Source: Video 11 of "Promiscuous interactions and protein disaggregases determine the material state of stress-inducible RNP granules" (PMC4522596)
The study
The authors examine the material properties of RNA-protein granules (P bodies and stress granules) in budding yeast and HeLa cells, and how chaperones that take apart protein aggregates (disaggregases) affect them.

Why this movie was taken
It compares living budding yeast with and without individual disaggregases during heat stress and recovery. Four panels, left to right as labelled: wild type (WT), Δhsp104, Δsse1, Δsse2. Green is GFP-tagged Nrp1, an RNA-binding protein used as a stress granule marker, expressed from its own locus. Cells start at 25°C ("before"), are heat shocked at 46°C, then returned to 25°C; time and temperature are printed top left. The last frame reads 187 min, 25°C; 37 frames, interval not stated. Wide-field fluorescence; the methods describe deconvolved maximum projections of 8-14 images. The scale bar length is not given for the movie (5 µm in the related figure).

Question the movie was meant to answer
How is Nrp1-GFP distributed in the cells before, during and after heat shock, and does this differ between the four strains?

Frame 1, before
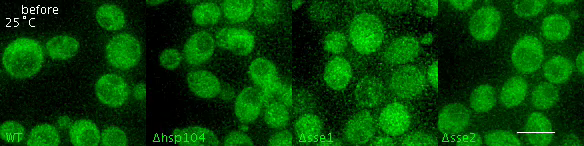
Nrp1 is dispersed through the cytoplasm in all four strains, as expected for unstressed budding yeast at 25°C. Cells are filled with smooth Nrp1-GFP signal and hold no distinct foci; several, most clearly in WT and Δhsp104, exclude it from a rounded compartment, probably the vacuole. The fine grain in Δsse1 extends into the space between cells, so it is noise rather than small granules. Signal varies between cells, especially in Δsse1, perhaps through differences in expression or focal depth.

Nrp1 is an RNA-binding protein with an asparagine-rich, prion-like region. In other work, severe heat stalls translation and misfolds proteins, and Nrp1 gathers with mRNA and other proteins into stress granules. Clearing heat-induced assemblies relies on chaperones: Hsp70 and its J-protein partners bind the aggregates, Hsp104, a hexameric ATPase, pulls polypeptides out through its central pore, and the Hsp110s Sse1 and Sse2 speed Hsp70's nucleotide exchange. Sse1 is normally the more abundant of the two, so losing Sse2 may matter less.

The 46°C shock will test whether each chaperone affects Nrp1 assembly, and the return to 25°C whether it is needed to disperse it. This shared diffuse baseline means none of the deletions alone makes Nrp1 visibly condense before stress.

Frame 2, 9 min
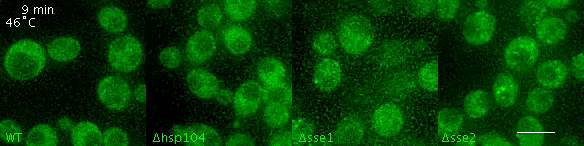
Nrp1 is beginning to condense at 46°C, but by 9 min most of it is still dispersed. The clearest change is in Δsse2, where several cells have turned granular and one holds a few distinct foci. In Δsse1, one cell now has a bright focus at its edge and small speckles sharper than its earlier grain. WT and Δhsp104 cells are at most slightly grainier, with no definite granules.

Severe heat probably releases mRNA from stalled ribosomes and exposes sticky, misfolded protein surfaces, so Nrp1 first collects in many small clusters. The earlier foci in the Hsp110 mutants could mean that weaker Hsp70 cycling lets clusters form or persist more readily. With so few cells, though, slight differences in heating or focus could also explain it; the blurring of some Δsse1 cells is probably focal drift, not loss of Nrp1. No strain has been shown to be blocked in assembly.

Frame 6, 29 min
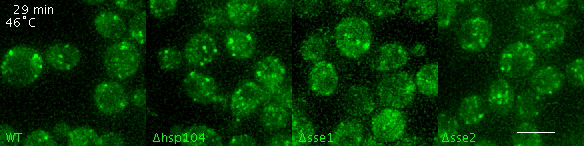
Nrp1 condenses into stress granules in all four strains during continued 46°C heat, so neither Hsp104 nor either Hsp110 alone is needed for assembly. WT and Δhsp104 cells begin together: both have clear foci by about 14 min and more by 19 min. Δsse2 cells keep their early lead, with about 1.7 times as many foci in the field at 14 min; afterwards, existing foci mostly strengthen. Δsse1 remains the least distinct: some cells form foci, and one dim cell gains a bright patch at its edge by about 19 min, but the brightest cells still hold mostly dispersed, grainy Nrp1, though noise and focus limit that comparison.

The cytoplasm dims by about 30-40% in every strain between the unstressed state and 29 min. Granules must draw on the soluble Nrp1 pool, but the total signal falls almost as much, so bleaching, focus or weaker GFP emission in the heat probably accounts for most of it. In one WT cell, several small foci give way to a brighter cluster, through growth or merging. Many granules lie near the cell edge, probably because the vacuole confines cytoplasm there. Several WT and Δhsp104 foci stay nearly in place for 10 min, hinting at low mobility, but this cannot show whether they are solid.

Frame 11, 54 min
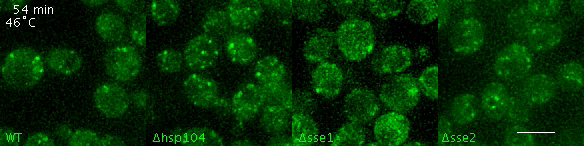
Nrp1 assembly has largely levelled off: with the cells still at 46°C, all four strains keep the granules they had and no clear new wave forms. In the large WT cell, one granule on one side and a group on the other hold nearly the same arrangement for 25 min, and the neighbours in that group do not merge into one large body. Liquid droplets that touch usually fuse, so this is consistent with stiff or tethered granules, but resolution cannot show that they touch. ATP loss or a crowded, heat-stiffened cytoplasm could also limit their movement.

Δhsp104 cells likewise retain distinct foci; in one, a focus at the edge has become the brightest in the cell. In Δsse2, granules and cytoplasm dim together while the foci stay about as numerous and as strong relative to the cytoplasm, so most granules are retained and bleaching or slow focus drift explains the fading; a couple of cells lose sharpness. Δsse1 cells keep a few bright peripheral foci amid grainy, mostly dispersed Nrp1. Disassembly remains untested until the heat ends.

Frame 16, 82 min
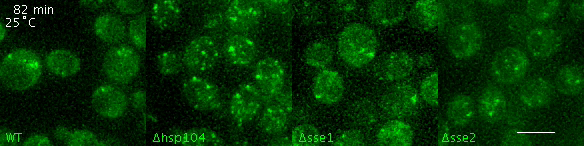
WT cells are starting to disperse Nrp1 now that they are back at 25°C (the shift falls between 59 and 66 min), while Δhsp104 cells keep their granules. Signal steps up in all four strains at the shift, including Δhsp104, so that jump reflects GFP brightness or focus at the cooler temperature, not release. After it, foci in the smaller WT cells weaken over about 15-20 min while their cytoplasm holds steady, so Nrp1 is probably returning to the soluble pool rather than just bleaching; the Δhsp104 cytoplasm dims by about 15% over the same time. The large WT cell clears more slowly: it keeps one granule on one side, and the group opposite rearranges into a tighter patch, hinting that granules move more easily as the cytoplasm recovers.

Δhsp104 cells still hold many bright foci, including a large one at one cell's edge, as expected if threading by Hsp104 is needed to pull Nrp1, or misfolded proteins trapped with it, out of granules; slower clearance remains possible.

One Δsse2 cell whose foci had softened shows sharp ones again at 72-77 min, which supports focus drift, but foci in the field as a whole become somewhat fewer. Δsse1 cells retain a few peripheral foci, but blur prevents ranking either Hsp110 mutant against WT.

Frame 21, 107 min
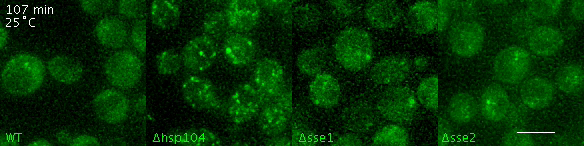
WT cells have now returned almost all visible Nrp1 to the dispersed pool. Before clearing, a mid-sized WT cell gathers its remaining foci into one patch that is still bright at 102 min and gone by 107 min; the large cell loses its patch over the same few minutes, keeping only a faint focus near its edge. Granules may be carried together, or the last to dissolve may lie in one region. With the cytoplasm still well filled, the loss fits disassembly better than bleaching.

Δhsp104 cells remain studded with granules at least 40 min after the heat ended, so the defect is strong, though very slow clearance is still possible. The large focus that one cell built at its edge during the heat is still there, now with a short chain of smaller foci beside it; whether these merge or merely lie side by side cannot be resolved.

Δsse2 follows WT fairly closely: most cells become smoother, and the large central cell also gathers its foci into one patch, while a few neighbours keep separate granules. In the large Δsse1 cell, a cluster shrinks to one small peripheral focus, and another cell keeps its bright edge patch. Hsp104 is present in both, and the remaining Hsp110 may partly sustain Hsp70 cycling. Haze in Δsse2 and noise in Δsse1 still prevent ranking them.

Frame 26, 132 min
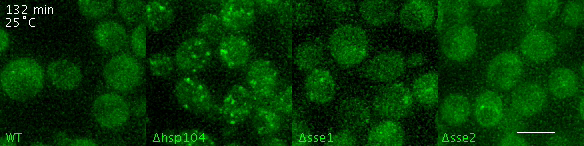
Δsse2 cells are now close to the WT state, perhaps 10-15 min behind it, while Δsse1 cells have dispersed most of their Nrp1 but hold on to single foci. In Δsse2, the cell with the clearest granules loses them gradually and most others are smooth, with cytoplasmic signal maintained. In Δsse1, the large cell's peripheral focus stays strong until about 127 min and looks weak at 132 min, a dip too brief to call clearance; a neighbour keeps its bright edge patch and another a few foci. Hsp104 still works in both strains, so neither Hsp110 alone is essential for clearing most granules; the delay probably reflects slower Hsp70 cycling, but haze and noise still limit the comparison.

WT cells, including the slow large one, are now smooth, so their assembly is reversible.

Δhsp104 cells still hold many granules about 65-75 min after the heat ended. In the cell with the large peripheral focus, that focus persists while the chain beside it disappears and a smaller focus opposite weakens. Hsp70 might slowly release some Nrp1 without Hsp104. The cytoplasm does not dim, so bleaching is an unlikely cause, but focus drift could also dim small granules.

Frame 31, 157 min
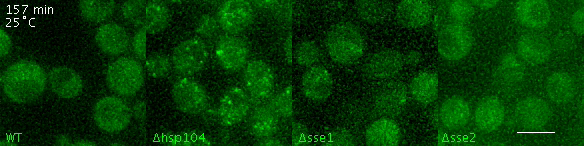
Δhsp104 cells still cannot clear their Nrp1 granules, at least 90 min after the heat ended, while WT cells remain smooth. Most Δhsp104 cells keep many foci, and the large peripheral one stays at its cell's edge throughout. The granule load is easing, though: the focus opposite it is hardly visible by 157 min, a neighbouring cell whose foci lay in a row now holds only smaller, scattered ones, and many elsewhere stand out less. Hsp70 with its partners may be releasing some Nrp1 without Hsp104's threading. The cytoplasm stays as bright as before, which argues against bleaching, but focus could contribute, so this is a severe delay rather than a proven complete block.

WT cells exclude Nrp1 from a rounded compartment, probably the vacuole, in the large cell and its small neighbour, resembling their pre-stress pattern.

Δsse2 cells lose their last distinct granules by about 147 min; later changes in sharpness and haze come and go, so they are focal. Δsse1 cells are mostly dispersed, but the large cell's peripheral focus reappears at the same place and a neighbour still has a small edge patch. These few sites clear slowly, as if their contents were harder to extract when Hsp70 is recharged less efficiently.

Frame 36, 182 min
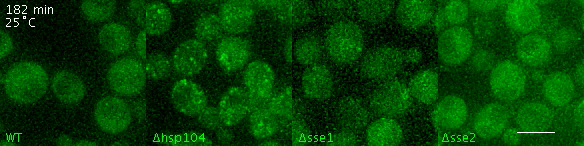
Δhsp104 cells still hold Nrp1 granules nearly two hours after the heat ended, about twice as long as the heat itself lasted, whereas WT cells remain smooth. Several Δhsp104 cells keep scattered foci, often near the edge. The long-lived large peripheral focus is still there late in the interval but stands out less by 182 min, while foci in a lower neighbour look sharper, so focus probably explains part of both changes. Slow, Hsp70-driven release remains possible, but without Hsp104 it cannot restore the WT state in this time.

Δsse2 cells keep Nrp1 dispersed. A large cell drifts or settles into view among them and is also essentially free of granules; a few brighter grains in its neighbour are too weak to call new assembly. In Δsse1, most Nrp1 is dispersed but a few sites have not cleared: the large cell's peripheral focus keeps returning at one place and is clear at 167 min, a smaller cell below shows an edge focus at 167-172 min, and a neighbour keeps the edge patch it formed early in the heat. Because they recur where foci formed under heat, these are probably surviving granules that move in and out of focus, not new ones.

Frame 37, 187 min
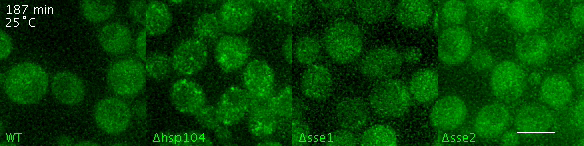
The system has nearly reached its end state and did not clearly change in these last 5 min. About two hours after the heat ended, Δhsp104 cells still hold Nrp1 granules, many near the cell edge, while WT cells keep Nrp1 smoothly dispersed. Some Δhsp104 foci look softer, but cells in several panels shift in sharpness too, so this is probably focus rather than late clearance.

In Δsse1, the small edge patch turns more diffuse while its neighbours also change in focus, so its dissolution is not established. Δsse2 cells remain free of distinct granules.

Across the movie, assembly needs none of these chaperones individually, but timely dispersal needs Hsp104. Probably Hsp70 must hand trapped proteins to Hsp104 for threading, while Sse1 and Sse2 partly cover for each other. Dependence on a disaggregase suggests aggregate-like, rather than freely liquid, granules, though the movie does not measure their material state directly.

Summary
Before stress, budding yeast in all four strains keep Nrp1 dispersed through the cytoplasm. At 46°C, Nrp1 condenses into stress granules: a few cells, mainly Δsse2, show foci by 9 min, WT and Δhsp104 have clear ones by about 14 min, and all strains have some by 29 min, though Δsse1 least distinctly. Assembly has largely levelled off by 54 min. Heat probably frees mRNA and misfolds proteins, which then gather with Nrp1.

After the return to 25°C (between 59 and 66 min), WT cells start dispersing granules by 82 min, are nearly clear by 107 and smooth by 132 min. Δsse2 follows closely, perhaps 10-15 min behind, with its last granular cell clear by about 147 min. Δsse1 disperses most of its Nrp1, but a few edge foci that formed in the heat recur until at least 182 min. Δhsp104 cells are still studded with granules at 107 min and keep a reduced number at 187 min.

In other work, Hsp70, recharged by Hsp110 exchange factors, helps bring Hsp104 to aggregates for threading; deleting either Hsp110 alone does not impair reactivation of aggregated luciferase, whereas losing both delays it (PMC5440654). The movie fits that division of labour, with Sse1 and Sse2 probably covering partly for each other.

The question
Nrp1-GFP is diffuse before heat and gathers into cytoplasmic foci during it in every strain. The strains differ mainly in recovery: WT disperses Nrp1, Δhsp104 retains granules for about two hours, Δsse2 recovers nearly like WT, and Δsse1 mostly recovers but leaves a few foci.

The movie answers clearly for WT versus Δhsp104 (before, 29, 107 and 157 min; at 187 min the remaining foci are softer). It answers only partly for Δsse1 and Δsse2, because noise, haze, focus drift and few cells make their delay uncertain. It shows that Hsp104 is needed for timely dispersal, not that clearance is impossible without it, and it does not measure whether granules are solid or liquid.

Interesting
1. Δhsp104 cells slowly lose granule load between 107 and 187 min, while their cytoplasm stays as bright or slightly brighter. Hsp70 with its partners may release some Nrp1 unaided, or granules may be degraded while new Nrp1 is made. Confidence is moderate: steady cytoplasm argues against bleaching, but focus could contribute. Test: follow single cells in calibrated z-stacks for longer, with Hsp70 or the proteasome inhibited.

2. One Δhsp104 cell builds a large peripheral focus during the heat, prominent by about 40-60 min, and keeps it to the end while neighbouring foci fade. Granules may coalesce or be collected at a deposit site for misfolded protein. Its presence is fairly certain; its origin is a guess. Test: fast 3D imaging with a misfolded-protein marker, plus photobleaching of large and small foci.

3. During recovery, a large and a mid-sized WT cell and a large Δsse2 cell gather scattered foci into one patch before it disperses, around 80-130 min, whereas Δhsp104 cells mostly keep theirs scattered. Partly loosened granules may move and join more easily, or be carried to one site, once the cytoplasm recovers. The patches are fairly clear in these cells, but their cause and generality are unknown. Test: fast 3D tracking of granules through recovery, with actin transport or Hsp104 activity blocked.

